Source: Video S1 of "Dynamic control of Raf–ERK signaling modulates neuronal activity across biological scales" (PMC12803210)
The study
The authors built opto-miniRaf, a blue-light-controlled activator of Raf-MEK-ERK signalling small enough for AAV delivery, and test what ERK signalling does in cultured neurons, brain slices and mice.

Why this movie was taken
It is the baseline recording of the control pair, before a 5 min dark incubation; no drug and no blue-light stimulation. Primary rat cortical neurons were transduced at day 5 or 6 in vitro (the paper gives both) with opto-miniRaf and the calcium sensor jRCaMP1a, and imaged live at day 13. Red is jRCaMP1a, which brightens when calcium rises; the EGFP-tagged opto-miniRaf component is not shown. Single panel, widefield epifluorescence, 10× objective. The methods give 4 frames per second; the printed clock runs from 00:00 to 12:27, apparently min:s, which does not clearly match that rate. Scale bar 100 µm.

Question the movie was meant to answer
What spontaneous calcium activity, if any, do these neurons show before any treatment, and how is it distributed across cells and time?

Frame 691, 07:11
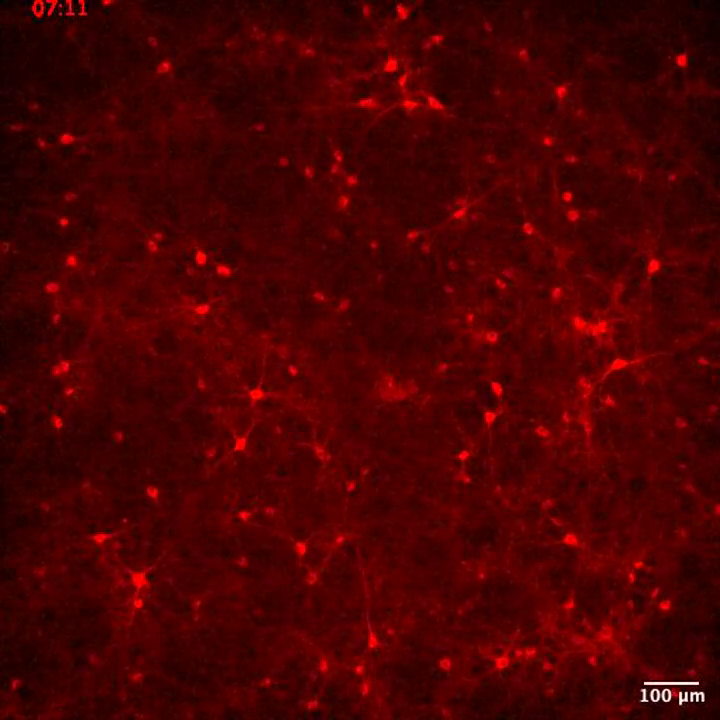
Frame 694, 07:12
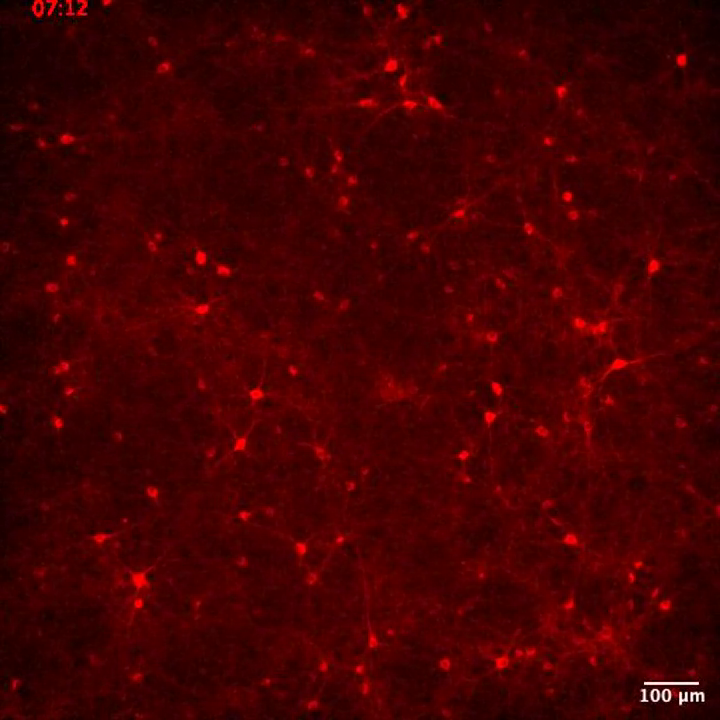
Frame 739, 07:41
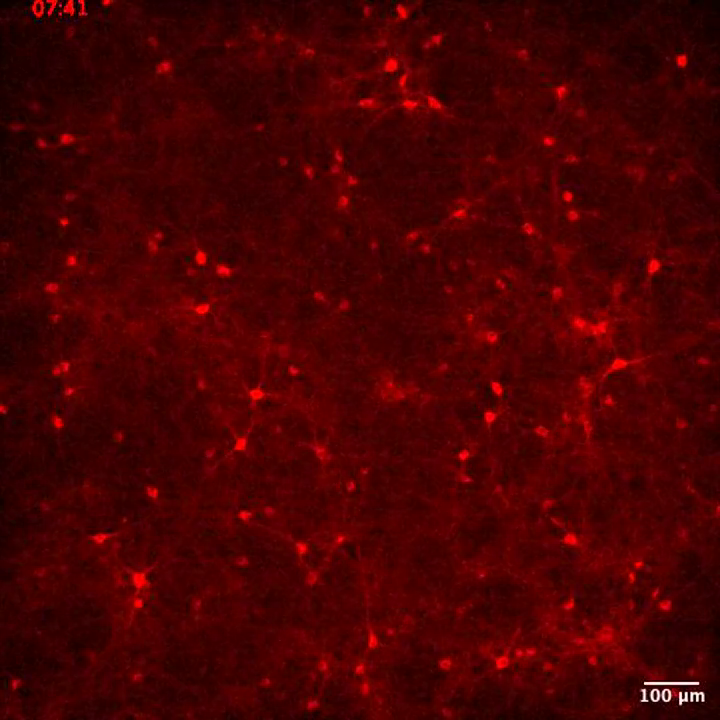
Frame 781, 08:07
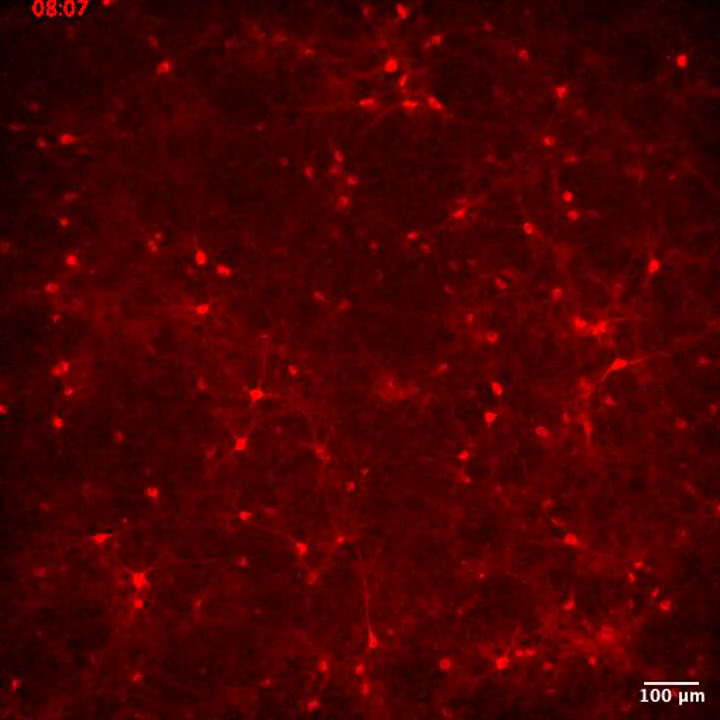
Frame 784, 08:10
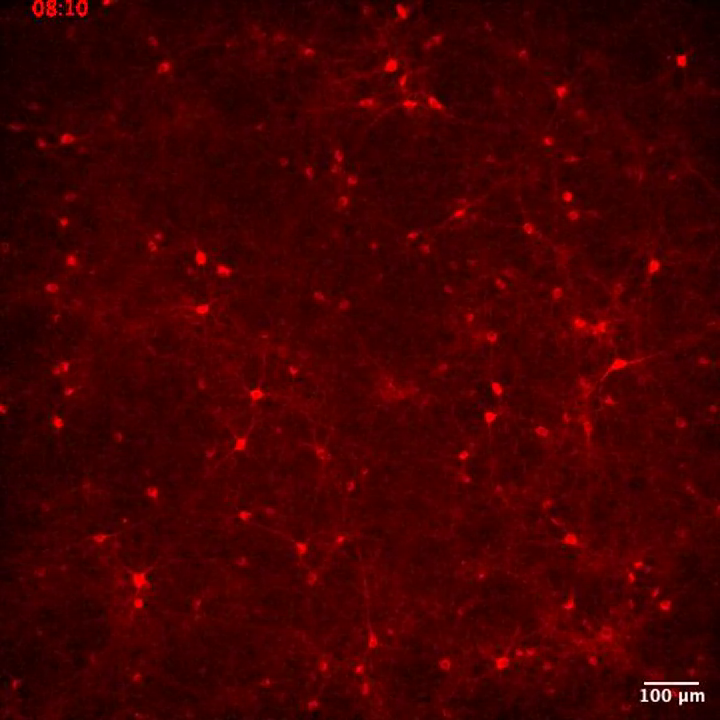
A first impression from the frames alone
A recurring small ensemble fires with slow kinetics, without igniting the network, and is seen only in the second half of the movie. Frames: at about 06:45, 08:37 and 10:21 the process rises about 16-20% and nearby somata about 30-53%, while the field as a whole hardly changes. The 06:45 event builds over about 3 s, and the somata take several seconds to decay. Network bursts rise within one or two frames and are almost gone about a clock second later. The gaps are about 112 s and 104 s, so a slow drive is possible, but two intervals cannot establish a rhythm. Known: sustained firing gives longer calcium transients than a brief synchronous burst. Inference: strong mutual coupling, shared input from an unlabelled cell, or electrically coupled interneurons. Glia are possible for the somata, but less likely for the cell with the neuron-like process. What keeps the activity contained is unexplained.

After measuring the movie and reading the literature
A stable neuron subgroup fires together between network bursts
In one untreated dish of rat cortical neurons, the same five widely spaced cells out of 236 repeatedly brighten together, three times very strongly, while most of the network stays quiet, and the group is found again in the second recording of that dish.

What cannot be tested comes first: the movie has no spikes, no drug block and no cell identity, and alternate frames give about 1.25 s sampling, so neither the cause nor the firing order is known. Three of the first reader's claims also fail. Weaker events of the same group occur from frame 105 on, so it is not confined to the second half. The predicted times at 03:05 and 04:55 are empty. Slow kinetics hold in 2 of 3 events, and clipping may contribute. Nor is containment special: 0 of 28 group events in two movies were followed by a network burst within four kept frames, against 2.8 by chance.

What is there is still real. At frames 649, 829 and 995, five of 236 measured cells, including the neuron with the long process, brighten together by 20-55% while the field changes by 0-2% and 11-21% of cells respond. In 2 of 3 events the group exceeds all 20 network bursts. Drift is at most 0.15 px. Twenty-eight comparably responsive cells stay low, and most nearer non-members are quiet, though a few beside two of the members rise by 13-19%.

The telling test ignores the three events. Clustering quiet frames of the first half returns exactly these five; the second half without the events, and S2, return four or all five with one or two extra cells. Shuffled timing gave any such cluster in 1 of 400 runs. A second cluster in the same analysis proved to be clipped cells, an artefact that does not apply to this group. In S2 the group fires at frame 465 with 5% of cells active, although a blind whole-event similarity test there found no excess.

The best reading is a stable functional subnetwork, joined by mutual or shared drive, that takes part in network bursts and also fires alone. The membership is seen; the coupling is inferred. It is one group in one dish. Split-half clustering suggests similar groups in S3, so it may be ordinary.

The paper plots sub-threshold events in Fig. 3B but analyses only those above 30% of cells. Lonardoni and colleagues already describe functional communities in cultures, and Yada and colleagues sub-populations shared by small and large bursts. What is left is a scattered, cell-resolved example kept across two recordings. Raw 4 fps data and AMPA or gap-junction block would be the next tests.

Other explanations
1. The most excitable or best-labelled cells showing weak network bursts (about 10%). For: member burst gains rank 4-18 of 236; 829 involves 21% of cells. Against: 28 other high-gain cells stay low; residual correlation among them is 0.06.
2. Gap-junction-coupled interneurons or an unlabelled hub (about 8%; the hub is a form of shared input). For: not excluded. Against: one member looks pyramidal; 0.1-0.5 mm is long for direct electrical coupling (established knowledge).
3. Glial calcium (about 2%). Against: synapsin-driven sensor, joint onset within about a kept frame, participation in network bursts.
4. Focus, light spread, compression or clipping (about 3%). For: clipping does create a false cluster in this very movie, 14 cells with pixel means mostly 245-252 and dF/F mostly at most 0.06. Against for this group: pixel means 159-229, dF/F 0.27-0.55, drift at most 0.15 px, separated members, second file.
5. Slow pacemaker mode (about 2%). Against: predicted times empty, irregular weaker events, event 995 not slow.

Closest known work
Nearest: PMC5549760 (passages opened; Lonardoni 2017): fewer than 10 spatially segregated functional communities in cultured networks, recurrently connected, where network bursts start. Same: stable communities. Differs: MEA spikes; communities defined by ignition and compact. Left as new here: one calcium-imaged, cell-resolved case of 5 scattered cells, kept across two recordings, with strong firing outside bursts.
PMC4815764 (passages opened; Yada 2016): repeating sub-populations in dissociated rat cortical cultures, shared by small and large bursts. Differs: order within bursts, MEA, about 3 weeks in vitro.
PMC9768383 (passages opened): local events alongside whole-network bursts, and functional modules, in calcium-imaged cultures, promoted by topography. Differs: region-level modules; flat controls strongly coherent.
PMC7254676 (passages opened): states that ensemble activity in cultures can involve the whole network or a subset of neurons.
PMC6739638 (passages opened): small synchronized groups in human organoid-derived cultures.
PMC4846379 (passages opened): jRCaMP1a half-decay about 0.64 s in mouse visual cortex.
PMC4673430, PMC5821811 (titles and abstracts only): burst predictors, avalanches.

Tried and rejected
Rhythm of about 110 s: predicted times empty. Second-half only: rejected. Uniformly slow kinetics: rejected. Special containment or delayed ignition: no clear departure from chance. Group leading network bursts: near baseline one kept frame before burst peaks, but a shorter lead is untestable. Second cluster of 13-14 scattered cells: a clipping artefact, pixel means mostly 245-252. Pixel-map correlation between events is low (0.09-0.13) because most pixels are noise; cell-level correlation is 0.60-0.78. Whole-event similarity in S2: no excess over null. The template's best match in S2 is a network burst (frame 177, r 0.72), 465 second (0.70). Random-set test (5 in 100,000) is circular because the five were chosen from those events; the first-half clustering is the independent test. Not runnable here: full 4 fps data, firing order, pharmacology, cell identity. Time base unresolved: clock 0.62 s per frame, Methods 0.25 s.

